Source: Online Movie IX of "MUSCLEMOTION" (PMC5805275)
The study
The authors build an open-source ImageJ tool that measures movement in videos of heart muscle from pixel intensity changes between frames, and test it on isolated cells, monolayers, organoids, engineered tissues, zebrafish hearts and human echocardiograms.

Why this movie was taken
It is an example of a fluorescence recording as input for the tool. Cardiomyocytes derived from human pluripotent stem cells were grown as a monolayer on Matrigel-coated glass-bottom 24-well plates and labelled with CellMask Deep Red, a dye for cell membranes, shown here in grey (brighter means more dye signal). Single panel; no drug treatment is mentioned. The main text does not give the cell line, frame rate or scale for this movie, and no clock or scale bar is visible in the frames supplied.

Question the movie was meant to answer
Is there movement in the membrane-labelled monolayer, where and when does it occur, and can it be followed from the fluorescence signal?

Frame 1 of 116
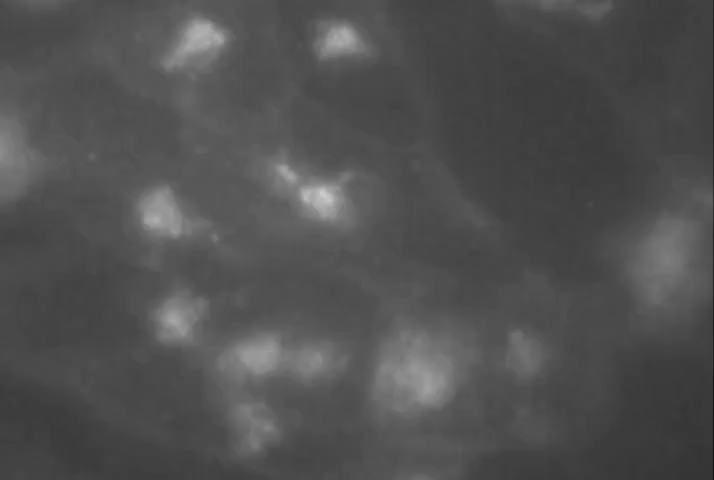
This is a sheet of human stem cell-derived cardiomyocytes attached to Matrigel, with CellMask Deep Red in their membranes. In such cells generally, a spontaneous action potential opens L-type calcium channels, calcium release from the sarcoplasmic reticulum amplifies the signal, and calcium binding to troponin lets myosin pull on actin. Gap junctions pass the excitation between neighbours, adherens junctions transmit the force, and calcium reuptake allows relaxation. The dye reports neither voltage nor calcium; it only marks membrane that the myofilaments can drag along, so the experiment asks whether displacement of that membrane alone reveals the beat.

Here the sheet itself stains weakly, with faint oblique bands that are probably cell borders or membrane folds. Most of the signal sits in a dozen or so compact, irregular clusters, some with short extensions. These could be internalised dye gathered near nuclei, or rounded, dying cells and membrane fragments stuck to the sheet; the blurred ones probably lie at another height. Either way, they can serve as passive markers of the contractile cells they are in or attached to. No sarcomeres are resolved, and one frame cannot tell whether the cells are relaxed or shortened, so this is only a reference position.

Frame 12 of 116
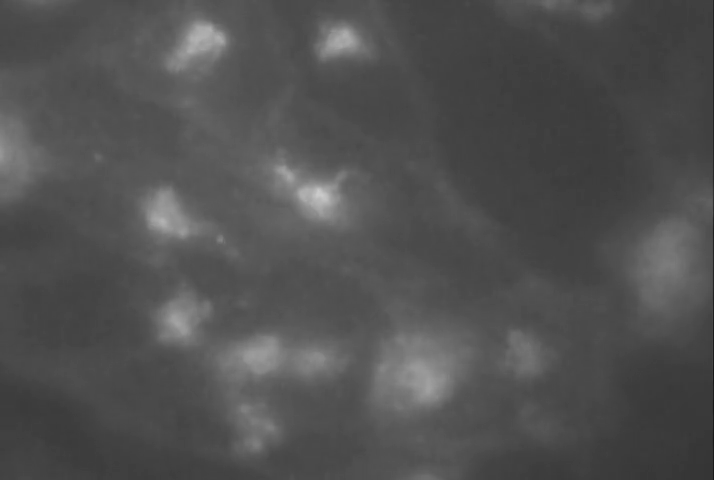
The sheet begins to shorten, probably the start of a beat. The membrane clusters hold their places through frame 10, then move over the next two frames. The cluster left of the central branched one, with the fine speck at its tip, moves inward by about 0.7% of the field width, while the branched cluster moves the opposite way to meet it, closing the distance between them by several percent. The shortening is not confined to this pair. The far-right cluster slides by about 0.4% toward the lower edge, roughly at right angles to the left cluster's path, and the upper-left cluster and the one below the left cluster follow inward by a similar amount. Such differently directed displacements argue against stage drift.

The likely cause is calcium-activated myosin shortening myofibrils between and beneath these clusters, with attached membrane dragged along. The upper-middle and lower-right clusters hardly move. Cells there may be non-contractile, more firmly anchored, or pulled equally from both sides; stillness does not prove they are unexcited. The long steady stretch suggests that frame 1 showed the resting position. Return to it would confirm contraction and relaxation rather than lasting deformation.

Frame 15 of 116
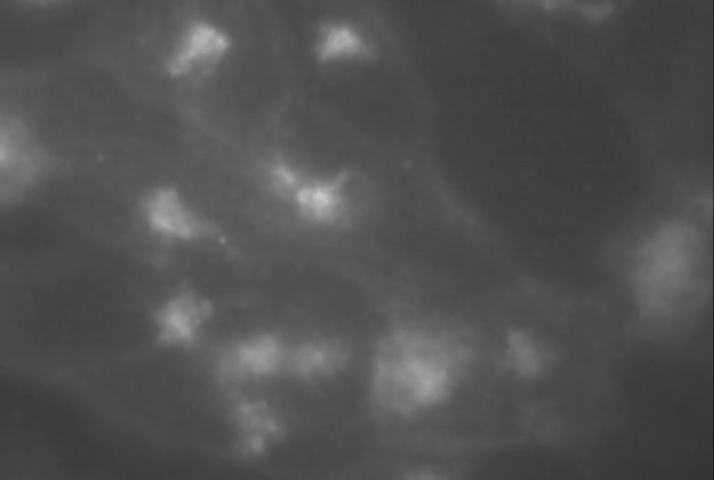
The sheet is still shortening, but more slowly and close to the peak of the beat. The left cluster, its tip speck and a fainter speck farther out creep about 0.3% of the field width closer to the center, and the lower end of the upper-left cluster shifts centrally by about 0.6%. On the branched cluster's other side a small speck is drawn toward it by about 0.7%, so both flanks are moving in. The far-right cluster also doubles its displacement, to nearly 0.9%.

The branched cluster, which moved earlier, no longer advances toward the left cluster and starts instead to slide away from the upper clusters. It probably lies between contracting cells whose opposing pulls nearly cancel along one line, leaving the small remainder to shift it sideways, while calcium-activated myosin still draws in both flanks.

The branched cluster's arms blur while the membrane band beyond it becomes better defined. Shortening cells usually thicken, so membrane may have risen or sunk through focus, but a small focus change could do the same. No clear recoil has begun, so relaxation remains unshown.

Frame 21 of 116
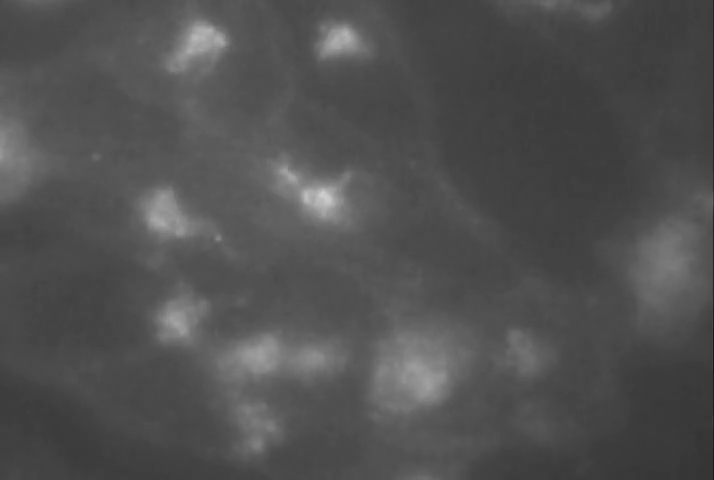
The sheet is now relaxing, and most of it probably peaked near frames 15–17. The left cluster, its tip speck and the fainter speck farther out slide back outward, while the branched cluster moves the opposite way, so the two clusters separate by four to five percent. The speck beyond the branched cluster moves back out by about 0.8% of the field width, and the far-right cluster has given up about a third of its shift. This reversal of every earlier movement supports contraction over drift or lasting deformation.

The branched cluster leads. It has lost half of its inward shift by frame 17, about four frames before the left cluster, and by frame 21 it lies slightly outside its resting place and shifted away from the upper clusters. It is probably being drawn along by left-hand and upper cells that are still shortened once the opposing flank yields, so its early return need not mean that its own cells relax early.

The return is gradual, whereas much of the approach took about two frames. In cardiomyocytes generally, relaxation waits for SERCA and the sodium-calcium exchanger to clear calcium so that cross-bridges detach; titin, stretched neighbors and substrate attachments then probably pull the cells back out.

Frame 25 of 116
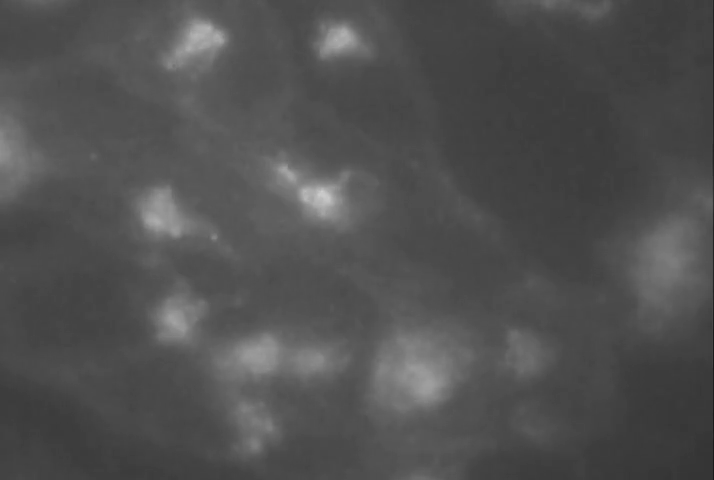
The sheet is in the late, slow part of relaxation. The left cluster and its tip speck slide outward by another 0.5–0.6% of the field width, the tip speck making about half of its move in the first frame and barely detectable steps by the end. The upper-left cluster eases outward too, its lower end most, so membrane there is probably being restretched. The far-right cluster gives back about 0.4% and still has almost 0.2% to go. The branched cluster drifts back by about 0.2%, from slightly beyond its resting place toward it, now moving with the left side instead of against it.

This tapering recoil fits the end of a beat. Few force-bearing cross-bridges probably remain, and the elastic pull of titin and adhesions weakens as the cells approach rest length, against viscous drag. Falling calcium would explain the loss of force, but the dye cannot show it. That the branched cluster follows the left side back suggests it had been held off its resting place by tension from cells still shortened there. A steady stretch should follow if this is diastole.

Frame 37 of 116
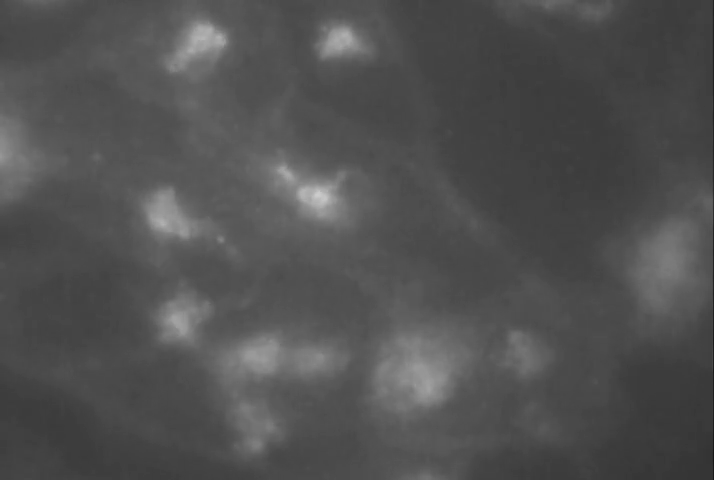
The sheet rests through diastole and then begins a second beat. From about frame 27 to 35 the clusters hold their positions to within about 0.1% of the field width, the steady stretch expected once recoil was complete. Motion resumes at frame 36. By frame 37 the left cluster and its tip speck have jumped inward by about 0.7–0.9%, the branched cluster has shifted toward them by roughly a third of that, and the gap between the two clusters has narrowed by around 5%. The speck beyond the branched cluster and the far-right cluster have each moved about half a percent, in the same directions as in the first beat.

The same membrane travels along the same lines, so the contractile machinery and its attachments probably impose a fixed pattern of pull. The cluster below the left one again moves inward slightly, while the lower-right cluster barely moves.

The onsets lie about 25 frames apart. A new action potential, from pacemaker-like cells here or elsewhere in the sheet, probably triggered this release of calcium; one interval cannot establish a regular rhythm.

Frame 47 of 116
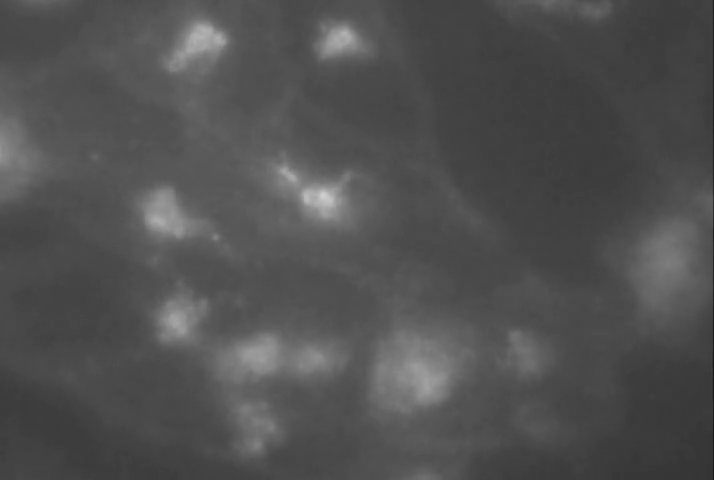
The second beat peaks around frames 39–41 and then gives way to relaxation. The left cluster's tip speck and the fainter speck farther out first creep slightly inward, while the branched cluster stops advancing and slides sideways, away from the upper clusters. By frame 42 it is easing back, and by frame 45 it has passed its resting place, when the left cluster still keeps about three quarters of its shift. The tip speck leaves its peak slowly and takes its largest outward step between frames 45 and 47. The gap between the two clusters has then widened by about 5%.

The branched cluster therefore goes in along one path and out along another, as in the first beat, whereas the left cluster nearly retraces its track. The speck beyond the branched cluster returns slightly before the left side does, and the far-right cluster, drawn in by about 0.9%, is still about 0.4% from rest. Unequal release by the two flanks could thus drag the branched cluster outward early; uneven calcium clearance, cross-bridge detachment or attachment stiffness could each cause it.

The branched cluster's arms sharpen as the right-hand membrane band softens, which supports beat-linked thickening or tilting. The peaks, like the onsets, lie about 25 frames apart, but two beats cannot establish rhythm.

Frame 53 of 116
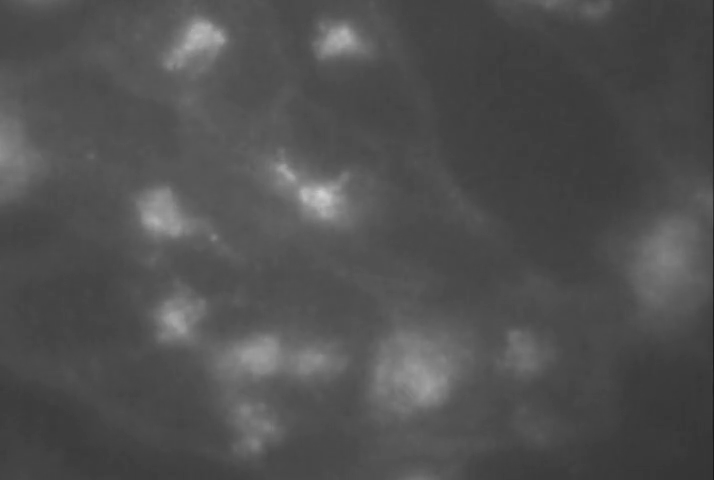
The sheet completes the slow tail of its second relaxation and enters what is probably diastole. The left cluster and the fainter outer speck drift outward by about 0.4–0.6% of the field width, and the tip speck by less, in small steps that become hard to detect over the last two or three frames. The far-right and upper-left clusters ease back by about 0.3% over the same frames. The branched cluster moves with the left side by about 0.3%, back from beyond its resting place, so the remaining motion is a shared settling rather than a mutual separation.

The same tapering recoil, with the branched cluster carried back at the end, closed the first beat, so it probably reflects a stable property of these cells or their attachments. Any few remaining cross-bridges are probably detaching while elastic recoil weakens against viscous drag. If the roughly 25-frame interval holds, a third beat should begin near frames 60–62, which would be a first test of regularity.

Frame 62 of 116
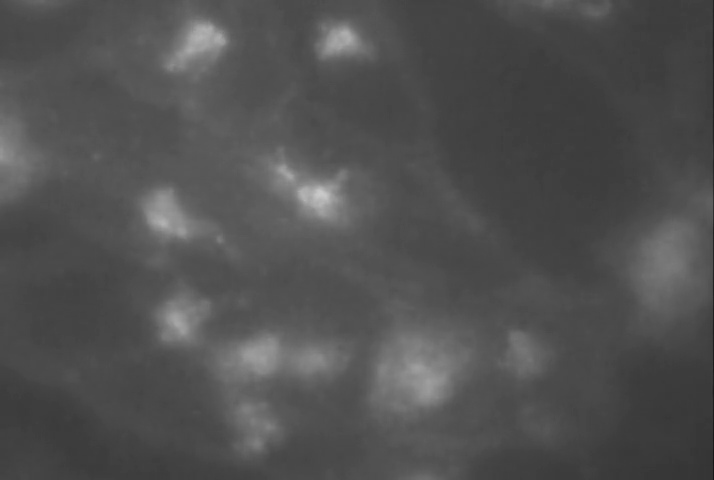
The sheet completes its diastolic pause and begins a third beat when the earlier interval predicted. From frames 53 to 60 the left cluster and its tip speck hold steady, confirming that relaxation had ended. At frame 61 the left cluster, its tip speck, the branched cluster's right arm and the far-right cluster all start to move. By frame 62 the tip speck is about 0.8% of the field width inward, the branched cluster has moved the opposite way by about a quarter to a third of that, and the gap has narrowed by roughly 5%. The far-right cluster has moved about 0.5% and the cluster below the left one about 0.3%.

The start is thus simultaneous across the field at this sampling, as expected if excitation crosses these coupled cells in less than a frame. The speck beyond the branched cluster gathers its shift slightly later than the left side, but softer attachments or slack taken up before force is transmitted could look the same as later activation.

Two intervals of about 25 frames support regular pacemaking, whether spontaneous or from an undocumented stimulus, with calcium probably re-engaging the same myofibrils each time.

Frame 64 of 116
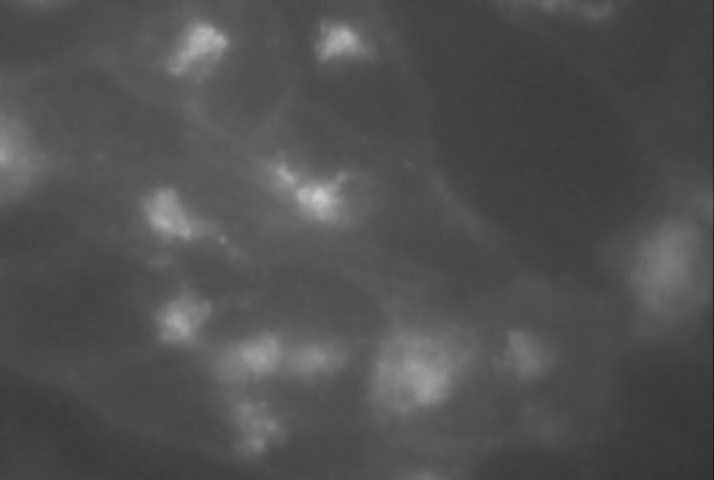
The third beat is now in its slowing, near-peak phase. The left cluster's tip speck creeps inward by another 0.3–0.4% of the field width, mostly by frame 63. The fainter speck farther out and the lower end of the upper-left cluster also move centrally, by roughly 0.5–0.6%, and the outer speck is still advancing at frame 64. On the branched cluster's other side the small speck is drawn toward it by about 0.7%, and the far-right cluster reaches about 0.9%. The branched cluster moves little and has begun to turn sideways, as it did at this stage of both earlier beats. Myosin is probably still drawing in both flanks while their opposing pulls, together with attachments, largely balance on it.

The branched cluster's arms blur and the membrane band beyond it becomes better defined for a third time. Opposite focus changes in two places, tied to the same phase of each beat, are better explained by cells thickening or tilting than by drift of the microscope. No recoil is visible, so the peak is not yet fixed, though frame 64 would fit the 24–25 frame spacing.

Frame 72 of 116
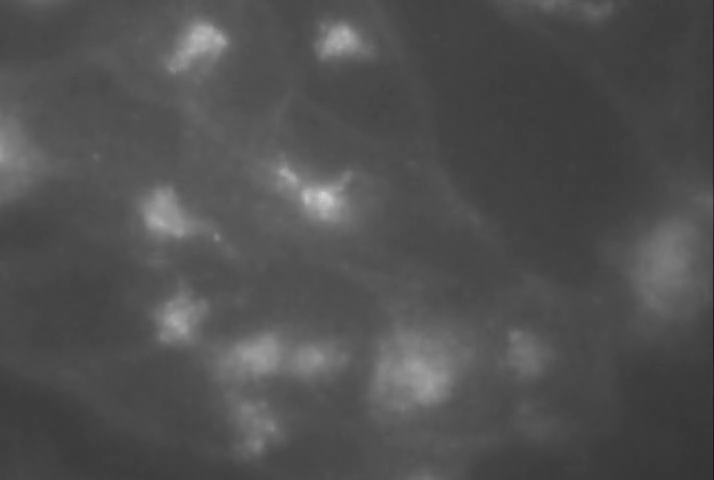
The third beat peaks around frames 64–67 and the sheet then relaxes, with the branched cluster again moving back first. By frame 68 it is already easing outward and shifted away from the upper clusters, and by frame 72 it has moved back by about 0.6% of the field width, slightly past its resting place. The left cluster's tip speck leaves its peak slowly, makes most of its return after frame 69, and has recovered only about 0.8% of its roughly 1.3% inward shift. The gap between the clusters widens by about 5%. The far-right cluster is slower still, with about two thirds of its displacement left.

A third peak about 25 frames after the second strengthens the case for regular pacing. The branched cluster's overshoot, while the left and upper cells are still partly shortened, suggests they are drawing it along after the opposing side has eased. In stem cell-derived cardiomyocyte sheets on rigid surfaces, neighboring regions can shorten and be stretched at different moments of one beat even when their action potentials match (PMC9299844), so unequal excitation is not needed.

The branched cluster's arms sharpen late in this interval, so the focus change again reverses with relaxation. The slow tail is still to come.

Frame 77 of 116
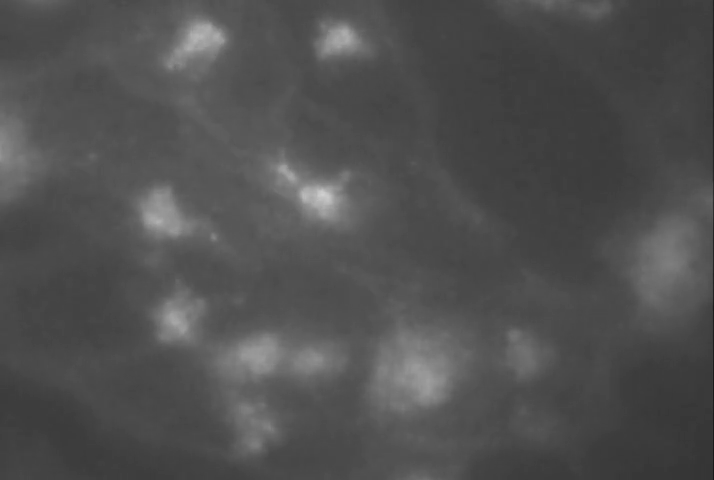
The sheet is nearing resting length in its third beat, easing through the slow tail of relaxation. The left cluster, its tip speck and the fainter outer speck drift outward by about 0.4–0.5% of the field width over five frames, bringing the tip speck close to full recovery from its 1.3% inward shift. The branched cluster moves the same way by about 0.3%, back from beyond its resting place, so the gap barely widens, as in the second beat. It is probably being carried with the recoiling left side as elastic tension redistributes and the last cross-bridges detach.

The far-right cluster eases back by about 0.4% and still has roughly 0.2% to recover, so it is among the last parts to relax. Its lag could come from slower loss of force there or from softer, more viscous attachments. The branched cluster's arms sharpen further, as expected if its height returns with rest length. Rest should follow, with a fourth onset near frames 86–87 if the rhythm holds.

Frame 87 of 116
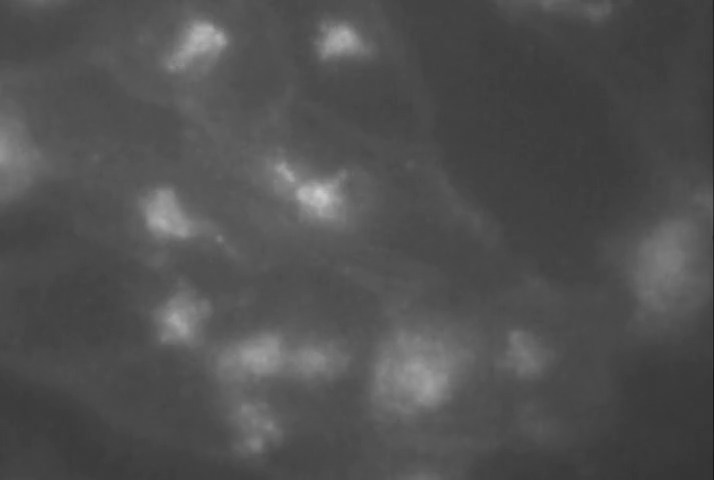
The sheet rests through the end of its third diastole, then starts a fourth beat when predicted. The left cluster, its tip speck and the branched cluster hold steady from frame 79 to 85, so the third relaxation was complete. Motion resumes at frame 86 on both sides of the gap. By frame 87 the tip speck has moved inward by about 1% of the field width and the branched cluster toward it by about a quarter of that, narrowing the gap by roughly 5%.

Three intervals of about 25 frames, with similar early displacement, indicate steady pacing and a consistent contractile response. Pacemaker activity or undocumented stimulation could supply the trigger; calcium entry and release probably follow. The left and branched clusters start in the same frame, as in the third beat, so neither clearly leads.

The speck beyond the branched cluster is drawn inward by about 0.7%, and the far-right cluster moves about 0.5% on its own line, so contraction spans the width of the field rather than the left side alone.

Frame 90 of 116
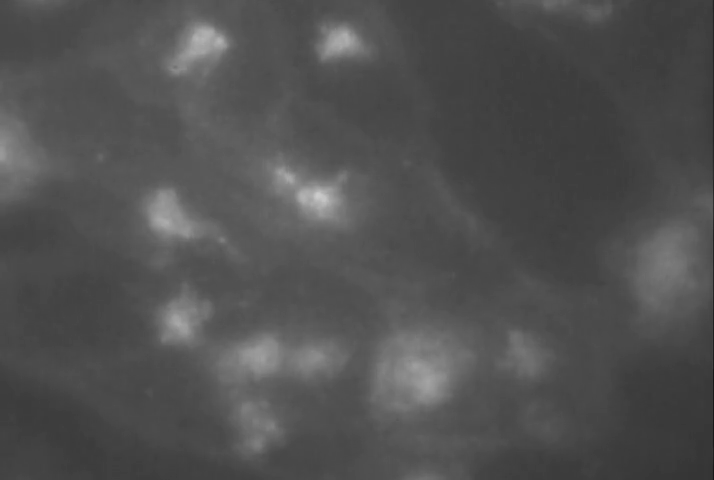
The fourth beat has entered its slowing, near-peak phase. The left cluster's tip speck moves inward by another 0.4% or so of the field width, mostly by frame 89, and the fainter outer speck and the lower end of the upper-left cluster move centrally by about 0.5–0.7%. The far-right cluster advances by about 0.3%. By frame 90 most of these motions have slowed sharply. The branched cluster no longer approaches the left one but slides by about 0.3% away from the upper clusters. Myosin force is probably coming into balance with elastic and adhesive resistance, and the branched cluster shifts sideways under the opposing pulls of its flanks.

The speck beyond the branched cluster is drawn toward it by a further 0.6%, and the faint membrane band nearby also shifts that way and becomes better defined. This supports force reaching that side, though those cells could be shortening themselves or simply being pulled.

No recoil is visible yet, but a peak near frames 89–91 would match the earlier 25-frame spacing, with similar late displacement suggesting an undiminished beat.

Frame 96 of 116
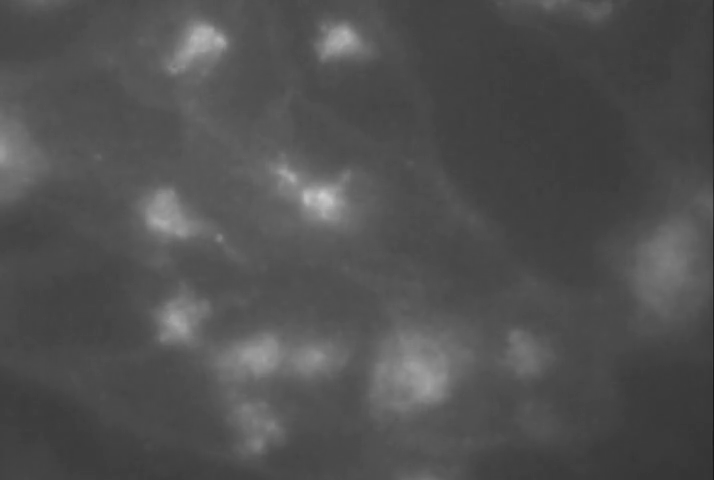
The fourth beat has passed its peak and the sheet is relaxing, again in stages. The branched cluster eases outward from about frame 91 or 92 and by frame 96 has moved back roughly 0.5% of the field width, farther than it was drawn in, and lies shifted away from the upper clusters. The speck beyond it slides outward by about 0.6%, so the pull on that side is easing too. The left cluster's tip speck holds near its peak until about frame 94, then starts outward, recovering only about 0.4% so far, and the far-right cluster has recovered only about a quarter of its shift. The gap between the two clusters widens by about 4%.

The branched cluster has now led in all four beats, and each time it swings past its resting place, so a lasting local property is likely. The speck beyond it also returns a frame or two before the left side. If the right-hand flank gives up force first, the still-shortened left and upper cells would pull the branched cluster their way. Earlier calcium removal or cross-bridge detachment on that flank, or stiffer anchorage there, could produce the difference; membrane displacement cannot decide between them. Most of the left side's recoil is still to come.

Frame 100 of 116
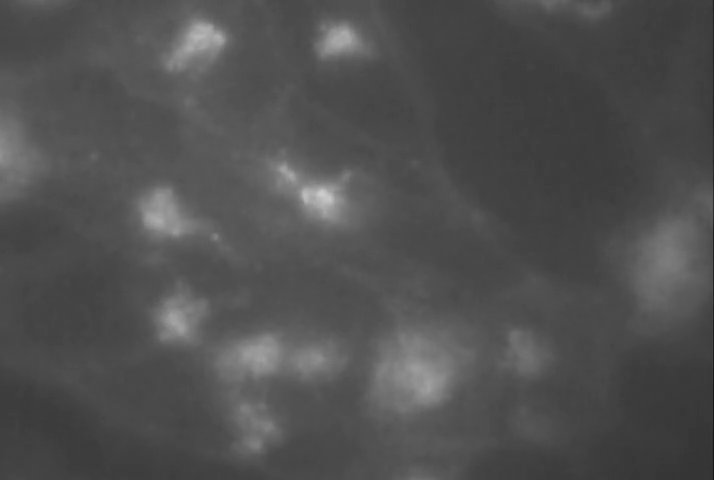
The sheet is in the late, slowing part of its fourth relaxation, with cells on both sides of the branched cluster still re-extending. The left cluster's tip speck slides outward by about 0.6% of the field width, roughly half of it by frame 97 and almost none after frame 99. This closely matches the first beat at the same phase, so the relaxation time course has probably changed little over four beats.

The speck beyond the branched cluster drifts away by about 0.6%, and the far-right cluster recovers about 0.4%, with roughly 0.2% left. The branched cluster shifts only about 0.2%, back toward the upper clusters and its resting place. It probably sits where tensions from its two sides nearly cancel, so its small movements report their difference rather than how far its own cells have relaxed.

Elastic restoring forces are probably fading as the last cross-bridges detach. The tip speck has not fully recovered its inward shift, so a small, slow tail may remain.

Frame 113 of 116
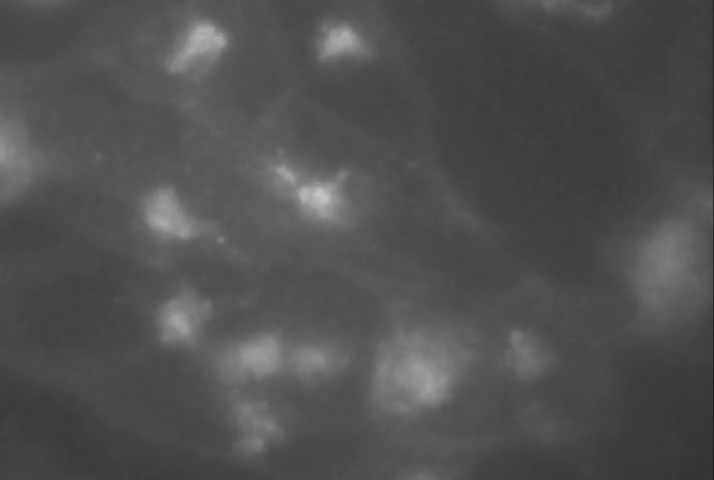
The sheet finishes its fourth relaxation, rests, and starts a fifth beat at the expected time. After frame 100, the left cluster's tip speck eases outward by only about 0.2–0.3% of the field width, then holds from about frame 104 to 109, so recoil is complete. Motion resumes at frame 111, when the tip speck has already moved about 0.35%, and the far-right cluster and the branched cluster's right arm have also begun to shift. By frame 113 the tip speck is about 1% from rest, while the branched cluster has moved toward it by a fifth to a third of that, narrowing the gap by about 5%. The far-right cluster has moved about 0.6%, the cluster below the left one follows slightly, and the speck beyond the branched cluster is again drawn inward.

Four intervals of about 25 frames, with matching early displacement, indicate stable pacing and no visible weakening; calcium is probably being restored between beats. The left side and the branched cluster's arm start in the same frame, so no part is shown to be activated first; any spread of excitation across this field is probably faster than the movie samples.

